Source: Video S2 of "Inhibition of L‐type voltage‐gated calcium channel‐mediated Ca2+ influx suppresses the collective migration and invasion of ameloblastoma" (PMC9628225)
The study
Ameloblastoma is a benign but locally invasive tumour of the jaw. The authors use patient tissue, primary cells, the human ameloblastoma cell line AM-1 and a mouse xenograft to test what part, if any, calcium entry through L-type voltage-gated calcium channels plays in tumour cell movement and invasion.

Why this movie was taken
It compares AM-1 cells in flat culture under three conditions. Panels, left to right, are labelled Mock (neither added), Ca2+ (calcium chloride added) and Ca2+ w VPM (calcium chloride plus verapamil, an L-type channel blocker). Green is a live-cell dye, CellTracker Green CMFDA, which fills the cells so they can be followed; it is not a calcium sensor. Spinning disk confocal, 37°C. The methods give one image every 10 min and 145 images per recording; this file has 97 frames, so the time span it covers is unsure. No clock or scale bar is visible in the frames supplied.

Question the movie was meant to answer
Do the movement, shape and arrangement of AM-1 cells over time differ between the three conditions, and if so, how?

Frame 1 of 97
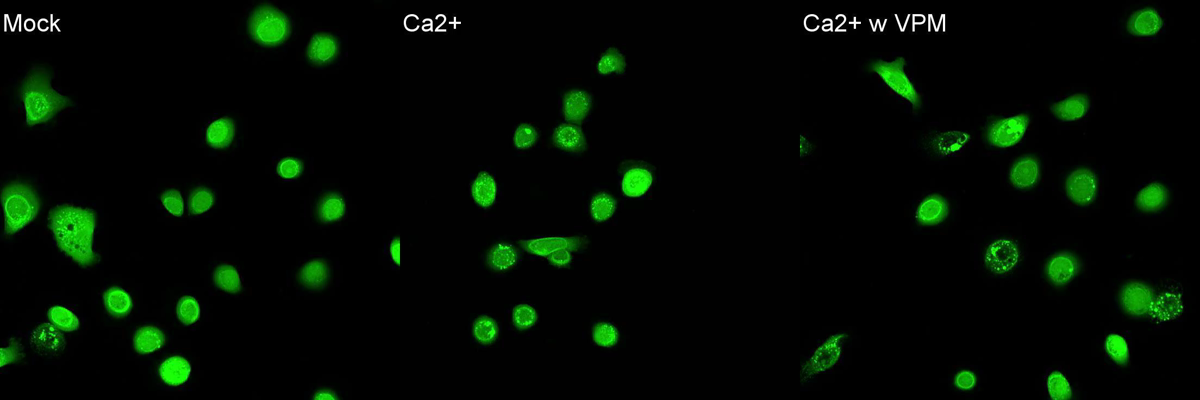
AM-1 cells are tumour cells from the odontogenic epithelium, the lineage that forms enamel. Epithelial cells of this kind crawl by extending actin-rich protrusions, gripping the substrate through integrins and contracting the rear, and they hold their neighbours through cadherins. Calcium could act on this system in two ways. Entering through L-type channels, it can drive actomyosin contraction and adhesion turnover; outside the cell, it stabilises cadherin bonds. Verapamil should block mainly the first route, so the third condition tests whether any effect of added calcium depends on channel entry. CMFDA, trapped in the cells after esterases and thiols act on it, reports cell position and shape but not calcium.

At the start, the cells are sparse and mostly single in all three conditions, with only a few touching pairs. Most are compact and round or oval, which suggests weak spreading, perhaps soon after plating, though one confocal plane could miss thin lamellae. A few are already spread or elongated: broad cells in Mock, spindle-shaped ones with verapamil, and, in the close-up, a tapered cell pressed against a smaller neighbour in Ca2+. Bright puncta, probably dye in vesicles, occur in every condition. The Ca2+ field holds fewer cells, which will limit contacts there. Movement cannot yet be judged.

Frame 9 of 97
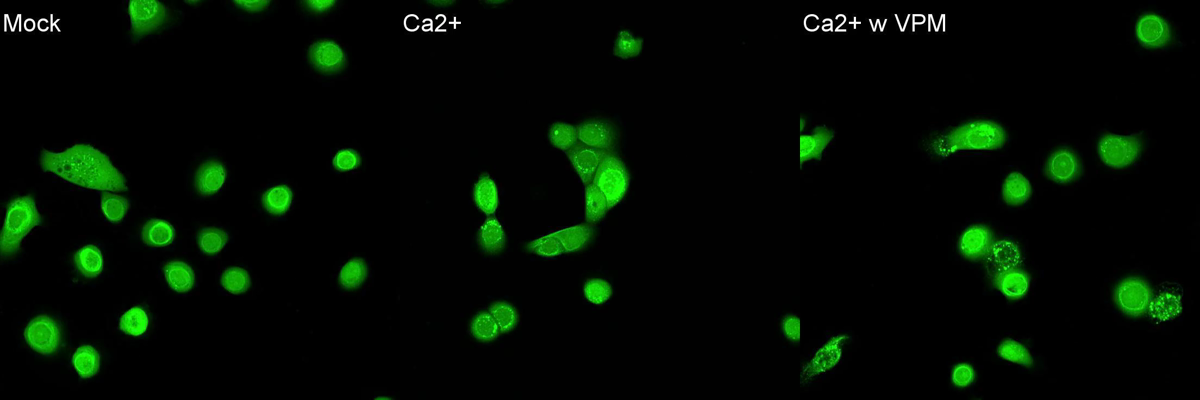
Within eight frame intervals, AM-1 cells given calcium have begun to behave as a group: neighbours meet and stay joined. Separate cells have built a curved chain of five, flattened against one another, and two further pairs have formed and held. Stable cadherin junctions would explain this, with contact slowing further crawling, though junctions are not labelled. The tapered cell's smaller neighbour sinks into its flank and indents it, which could be tight packing or the start of one cell burrowing into another. I expected the sparse Ca2+ field to limit contacts; it did not.

Mock cells mostly travel alone. The early close pair separates, nears again and drifts apart, and the large vacuolated cell shifts its protrusions between corners before elongating and meeting a small neighbour. Compact cells also move far, so their roundness does not mean they cannot crawl; thin lamellae probably lie outside the focal plane.

With verapamil, cells still move, and several meet near the spindle-shaped cell, then separate, while two others converge on a punctate cell. If this lasts, extracellular calcium alone would not explain the cohesion. The punctate cells there barely move and may be unhealthy.

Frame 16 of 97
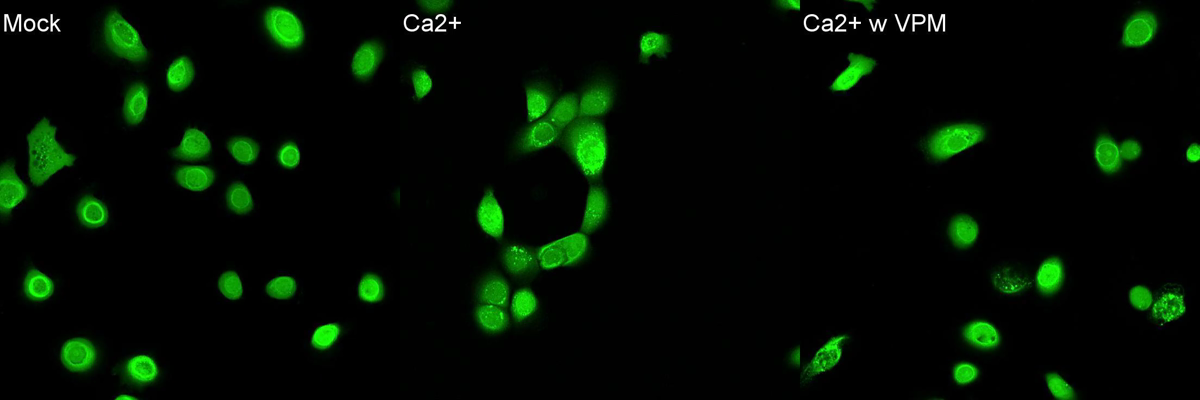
With added calcium, AM-1 cells keep joining one growing assembly, now an open arc that links the original chain to the tapered pair and cells beyond. The lone cell docks on the tapered pair, slides along its flank and settles beside the lower pair, so adhesion here lets cells rearrange rather than freezing them. Within the tapered pair, the smaller cell sinks deeper into the larger. The chain's lowest cell is drawn out into a narrow bridge, as expected if tension passes through its contacts, and another cell joins the far end. Repeated capture by cadherin junctions would explain this; attraction between cells is possible but untested.

Mock cells still cross the field singly and their contacts rarely last: the vacuolated cell loses its small neighbour, stretches, then pulls in its long end. So far the typical Mock cell is displaced roughly five times as far as one with verapamil, with calcium alone in between.

With verapamil, the central cluster loosens and most cells stay apart, though one new pair touches. Several cells hardly shift, including the spindle-shaped one. Two others abruptly become small smooth spheres that show no nuclear outline, as in mitotic rounding, although lifting out of the focal plane could look similar.

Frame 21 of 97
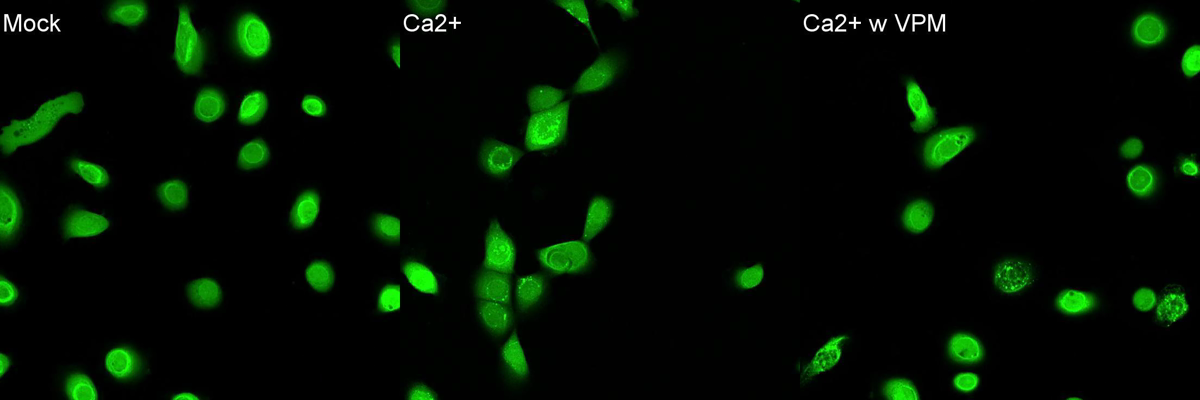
With added calcium, AM-1 cells show that their junctions carry pulling force and can give way: the open arc breaks in two. The upper group's bright large cell stays tied to the slender bridging cell by a thinning strand, which then lets go, and both cells draw in. Opposed crawling, perhaps aided by actomyosin contraction, probably overloaded the contact. Yet many cells stay linked: the upper ones form a stretched file, its leading cell trailing a fine tether, while the chain's pointed left cell stacks onto the lower pair and another slides to the stack's far end without losing touch.

The tapered pair meanwhile becomes a cell-in-cell figure. The smaller cell is now ringed by the larger, with a dark gap like a vacuole between them and the host nucleus bent to a crescent. In other epithelial tumours, entosis does this through cadherin adhesion and actomyosin contraction (PMC12524069); a deep indentation cannot be excluded in one plane.

Mock cells lack such tethers. Close neighbours simply disperse, one crossing well away, and the vacuolated cell becomes a long ribbon.

With verapamil, the recent pair parts, but a mobile cell reaches the spindle-shaped one, and two slow-moving pairs remain close. Several cells still barely shift, consistent with reduced motility.

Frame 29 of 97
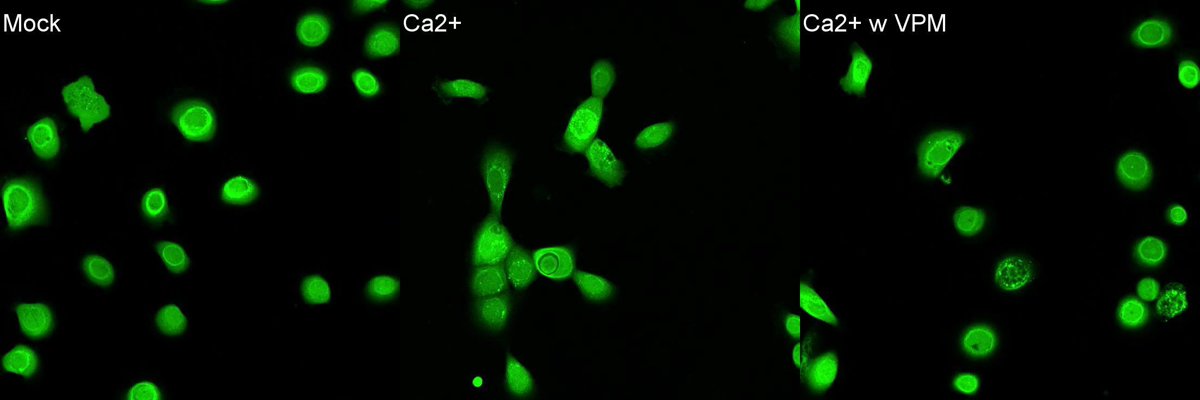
With added calcium, AM-1 cells remodel their groups by swapping partners. The rear cell of the upper file leaves it, crosses the gap and docks on top of the lower stack, then stretches outward while keeping its hold. The tethered leading cell is lost from view, but a ragged cell with a dark vacuole, until now wandering alone above the group, docks in its place; the upper cells pack into a knot of four before one leaves. The engulfing cell's slender neighbour swings round its flank as it regains a link to the stack, and the cell inside it stays smooth and intact. Capture is not automatic: an incoming cell touches the stack, draws out a strand and departs. Cadherin bonds that resist pulling yet turn over would explain this.

Mock cells change shape without grouping: the ribbon shortens into a lobed cell, and a spindle-shaped one rounds up, probably by detaching and contracting its ends.

With verapamil, the spindle-shaped cell's visitor leaves, but another crawls to a slow-moving pair and stays close. One of the small spheres expands again into a single full-sized cell with a clear nucleus, so it had rounded rather than died. Motility varies between cells, and some grouping survives channel block; adhesion itself remains untested.

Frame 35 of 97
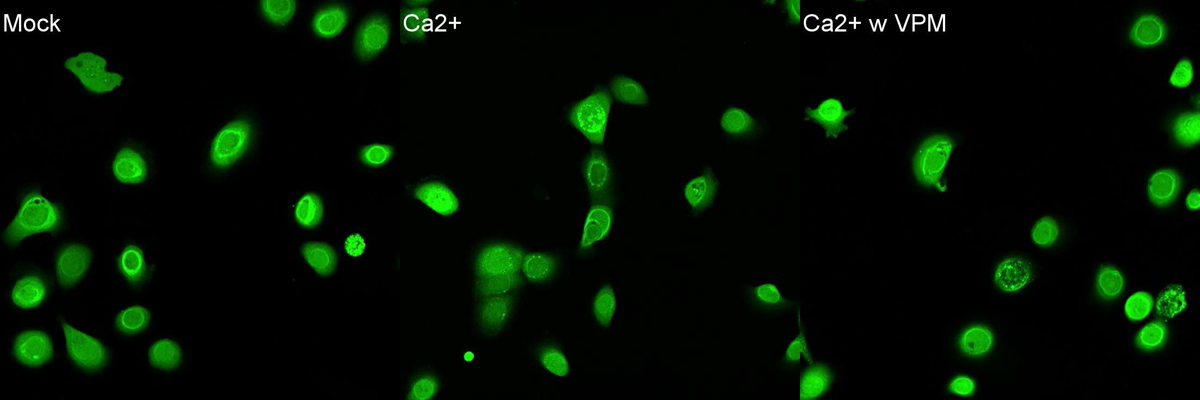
With added calcium, AM-1 cells dismantle one group and rebuild another, so individual bonds are short-lived while grouping continues. The cell stretched from the stack lets go, touches an incoming spindle-shaped cell, draws out a strand with it, then transfers to the upper knot. The engulfing cell loses its neighbour and the stack, crosses the gap with the smaller cell still inside it and joins below, making a new file of four; carrying a passenger does not stop it crawling. At the end, a tip begins to protrude from its lower end. The stack itself barely moves. Such fast exchange fits junctions that form and fail under crawling forces, though chance collisions contribute.

Mock cells also meet, but without lasting linkage: one touches the vacuolated cell and moves off, and two compact cells approach and part. A bright, grainy sphere appears abruptly and stays put, probably a dying cell that settled from the medium.

With verapamil, one cell travels steadily past the immobile punctate cell, while another rounds up on spiky retraction fibres. The slow-moving pair shifts around each other yet stays together. The second small sphere puts out a bleb and re-expands as a single cell, after about twenty images round. Most other cells scarcely move, again suggesting reduced motility.

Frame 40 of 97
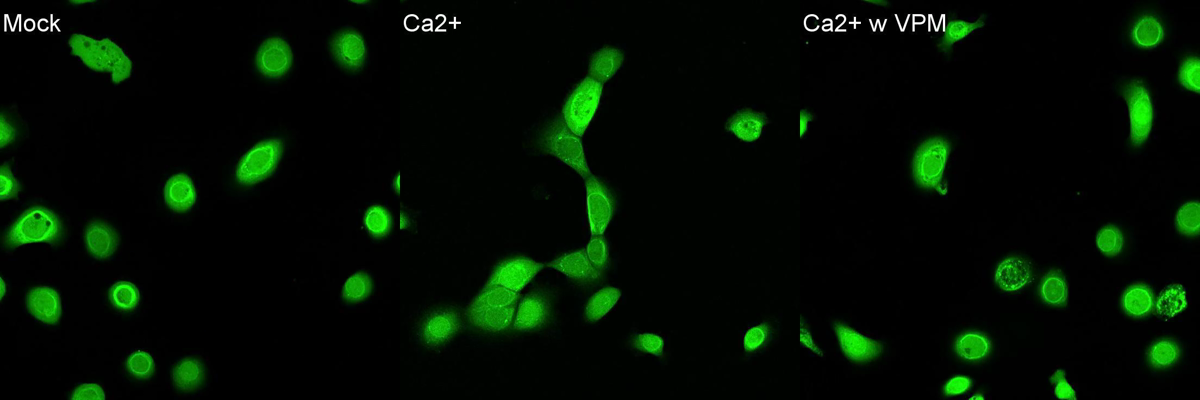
With added calcium, an AM-1 cell climbs out of the cell that had enclosed it, and the two groups rejoin as one strand of about ten cells. The inner cell pushes a tip through the host's lower end, squeezes out and stands clear by the next-to-last image, still attached by a narrow join; the host's bent nucleus fills out again. Live release from entosis is known in other epithelial cells (PMC9102690), so this enclosure was probably reversible and not a death. The freed cell helps close the gap: a cell on the stack's flank stretches across to meet it, while newcomers pack beside and below the stack. Drawn-out joins suggest cadherin contacts carrying tension. Outside the strand, a pair tethers, then parts, so calcium does not secure every contact.

Mock cells keep travelling separately. A compact cell's faint fringe shifts sides and disappears, supporting thin lamellae that this focal plane largely misses. The grainy sphere vanishes, so it was probably loosely attached.

With verapamil, two central cells pass closely in opposite directions without joining, while a newcomer elongates alone. Several others barely move. Weak grouping therefore cannot be blamed only on immobility; contact capture may also be less effective, though chance and density could contribute.

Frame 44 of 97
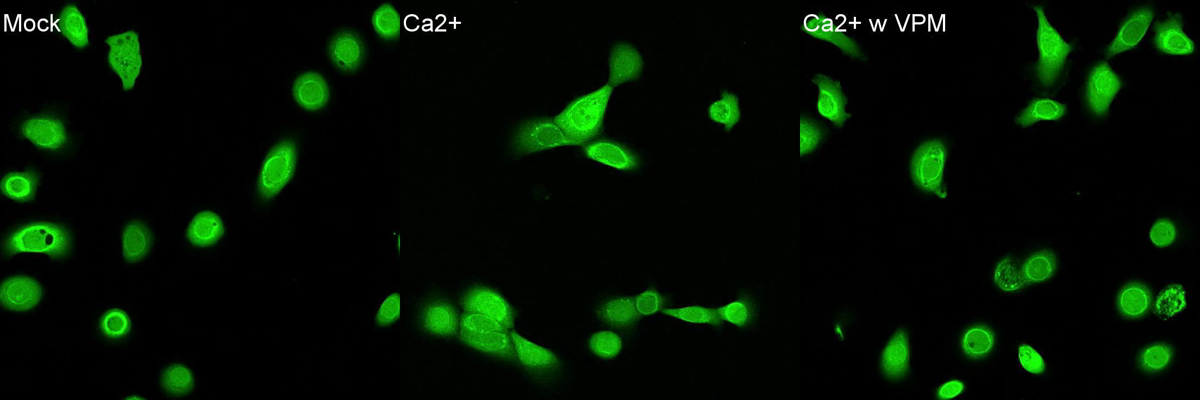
With added calcium, AM-1 cells lose the continuous strand almost at once: its stretched joins both give way by the next image, so that linkage was brief. The freed ends recoil in keeping with tension. The former host swings up against the upper group but keeps its neighbour, and the stack's top cell pulls in its tip. The cell that had escaped it stays paired with the stack's former flank cell. This pair gains a small cell, which had briefly touched the nearby oval cell, and then a second newcomer; the small cell is stretched between the pair and the last arrival, making another file of four. The stack persists while one of its side cells elongates outward from a narrow contact. Grouping thus seems to rest on repeated capture by short-lived, probably cadherin-based bonds.

Mock cells drift and turn without lasting contacts.

With verapamil, several cells enter or spread in the upper right, and a long cell there shortens and shifts, so crawling is not uniformly suppressed. They come close but mostly stay separate. One cell presses against the punctate cell; others hardly move.

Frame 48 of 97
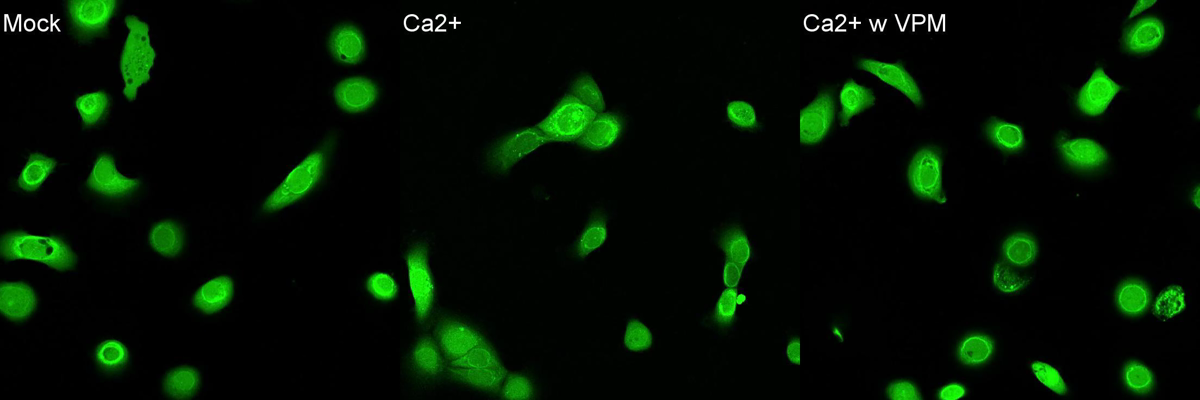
With added calcium, AM-1 cells show that a joined group can travel together. The lower stack shifts about two nuclear widths toward the field's lower edge while its members stay packed and its left cell closes in; immobile debris nearby rules out stage drift. Crawling cells probably drag their neighbours through cadherin contacts. An elongated newcomer then points its tip at the stack, with no clear join yet. The upper group also tightens: the cell on the narrow neck is drawn in and the former host turns against it, consistent with contraction across junctions. The file of four breaks at once, but a small cell, probably the one that escaped its host, appears to transfer from one half to the other, leaving a file of three. Its former partner, the one-time flank cell, briefly touches the oval cell and leaves.

Mock cells still travel singly; two near the vacuolated cell move well away from their starting places, and the spindle-shaped cell lengthens.

With verapamil, two mobile cells touch in the upper right, then part. The cell beside the punctate one keeps contact while shifting around it; many others barely move.

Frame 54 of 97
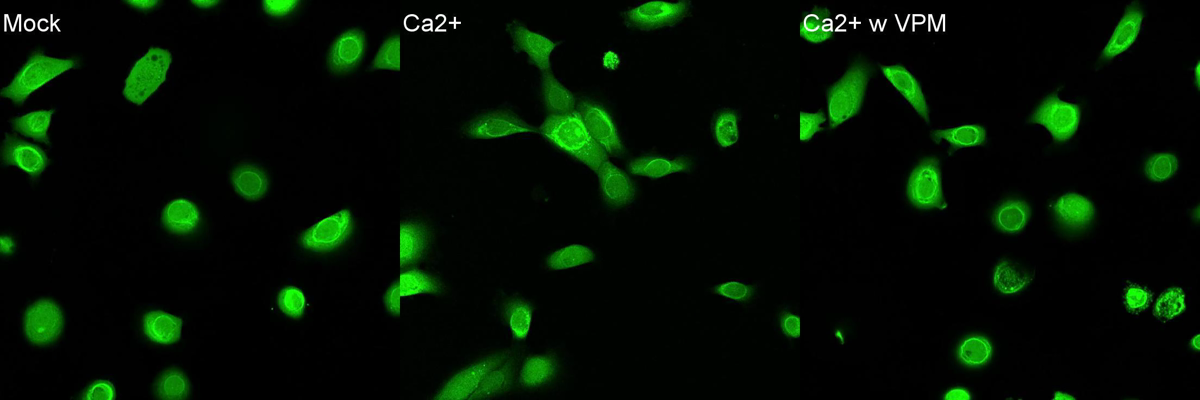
With added calcium, AM-1 cells recruit new members into the upper group, which grows from four cells to about seven. The one-time flank cell, which left the broken file, stretches into a thin strand and briefly bridges this group and the oval cell below. It then releases the oval cell and shortens toward the group, as if the firmer contact wins and contraction reels it in. A spindle-shaped cell, probably from the broken file of three, docks beside it, and another joins from above. The group becomes branched, with cells pulled outward yet still attached, consistent with tension-bearing cadherin contacts. The stack moves partly out of view; its newcomer joins by a tapered tip, then lets go.

Three Mock cells crowd together, so grouping is not exclusive to added calcium; whether it lasts is unclear.

With verapamil, a mobile cell slides along the spindle-shaped cell and leaves, while the punctate cell's long-standing neighbour separates. One smooth cell abruptly shrinks and turns grainy at its edge and stays so, probably dying. Similar graininess appears with calcium alone, so verapamil toxicity cannot be inferred.

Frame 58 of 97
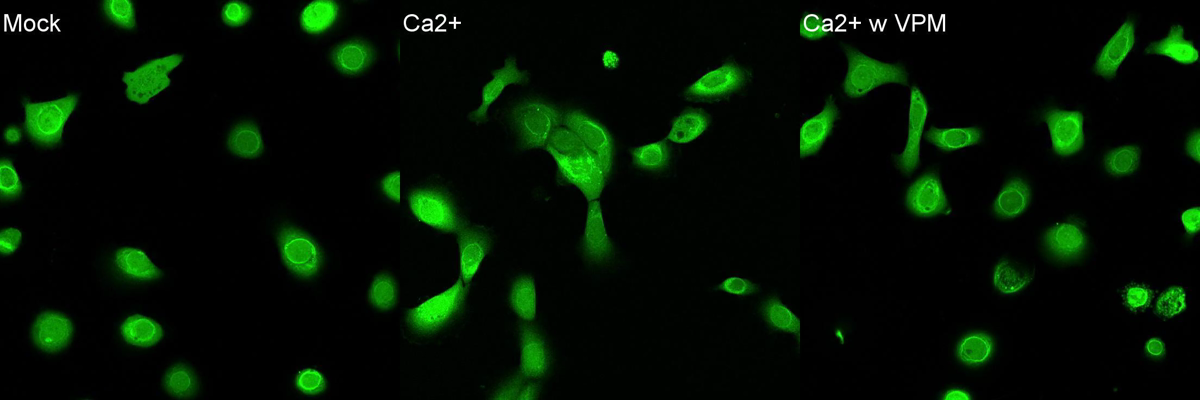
With added calcium, AM-1 cells show how a newcomer can become the link in a chain. A small cell touches the oval cell, leaves it and joins a side-by-side pair just as that pair's flat contact narrows to a neck. It then slides between them: their direct join is lost, and both now hold it by tapered tips. Cadherin bonds forming on a new face as old ones fail under tension would explain this. The oval cell instead docks on a stack cell.

The upper group loses its top cell and its spindle-shaped recruit, which pairs with the vacuolated cell outside. The core packs tightly, yet its lowest cell crawls outward on a fan-shaped front, its rear held by a narrow neck.

The Mock trio disperses, so its crowding was transient.

With verapamil, a spread cell extends an arm to the lengthening spindle-shaped cell, apparently touching it. Shape change and contact therefore persist with channels blocked, though most cells still travel little.

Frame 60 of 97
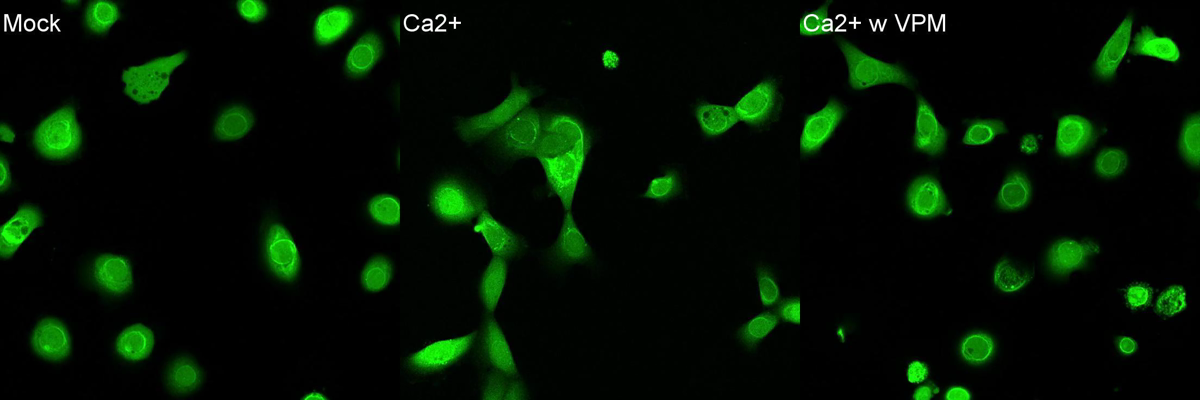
With added calcium, AM-1 cells turn one broken contact into a link between two groups. The linking cell first loses the lower bright cell and draws in against the upper one. By the next image it has stretched the other way and reached the oval cell above the stack, while a narrow tip still holds its first partner. This is partner exchange again, probably with cadherin bonds failing on one face as they form on another. The upper group's outward-crawling cell also stays attached, and its partner is now drawn into a matching taper, as expected if both bear tension. A spread-out cell docks on the group's far side; the recruit leaves the vacuolated cell, which takes a new partner.

Mock cells stay separate, and the broad cell withdraws its corner.

With verapamil, the arm to the spindle-shaped cell persists as that cell shortens, so channel block does not prevent a contact that seems to bear tension. Grainy bodies appear abruptly, probably dying cells drifting in.

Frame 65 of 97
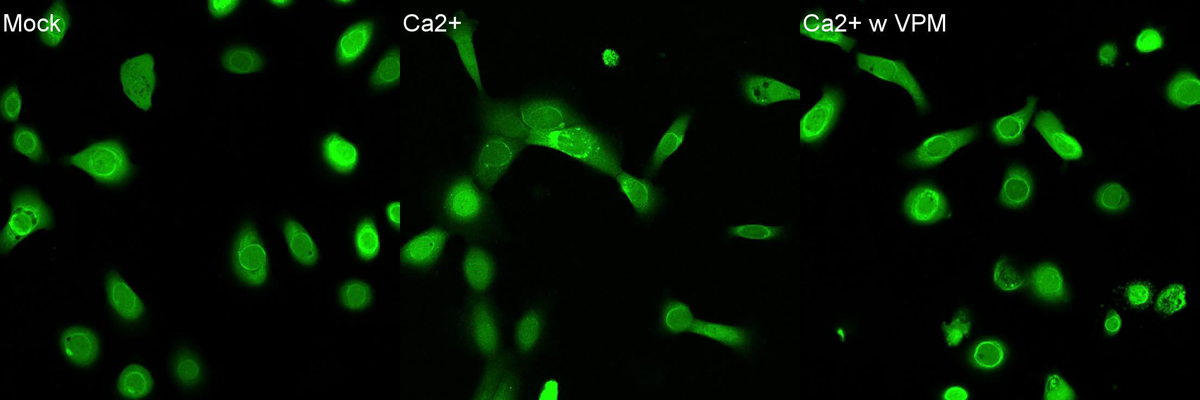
With added calcium, AM-1 cells break the upper group's most stretched contact, yet the freed cell settles only briefly elsewhere. The linking cell gives up both its partners and crosses to the outward-crawling cell as their neck to the group lengthens and snaps; the oval cell stays on the stack. The group's rear cell recoils and flattens sideways, consistent with released tension. The new pair then separates: the outward-crawling cell comes to lie beside the stack, while the linking cell travels back to the group and meets its newly extended far end, also contacting a spindle-shaped cell. Meanwhile the group broadens against the large cell, and a newcomer docks on that cell's other side. The spread-out cell pulls away as a thin ribbon, then points a fine tip back at the group. Short-lived, probably cadherin-based bonds again let cells circulate between groups.

Mock cells remain separate; the vacuolated cell retracts its tail and compacts.

With verapamil, the arm to the spindle-shaped cell thins and releases after several images, and both cells stay elongated. The spindle-shaped cell then approaches two others, but a firm join is unclear.

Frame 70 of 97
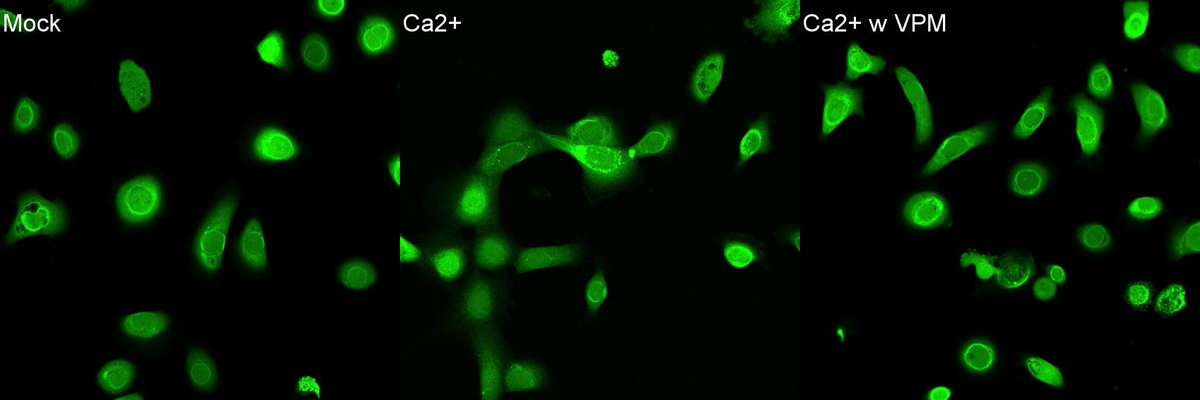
With added calcium, AM-1 cells build and lose another bridge while the left side of the assembly keeps its links. A neighbour of the grainy-vesicled cell is drawn in, and another cell and the vacuolated cell fall in behind it, making a short file. This lasts only an image or two: the outer pair leaves, then separates, while the inner cell stays on a narrow tip. The upper group is pulled apart too, its two halves now joined by thin strands as the vesicled cell spreads outward. Strained but surviving cadherin contacts would explain this. The cell that lay beside the stack turns and docks end-on, so lying alongside can progress to attachment. A lower pair parts.

Mock cells keep moving singly; two lie side by side, still visibly apart.

With verapamil, upper cells elongate, spread corners and shift past one another, so crawling clearly persists in some, mostly without firm joins. The punctate cell's broad, smooth neighbour abruptly rounds to a small sphere with no nuclear outline. As two earlier spheres re-expanded, this may be mitotic rounding or loosening from the substrate rather than death.

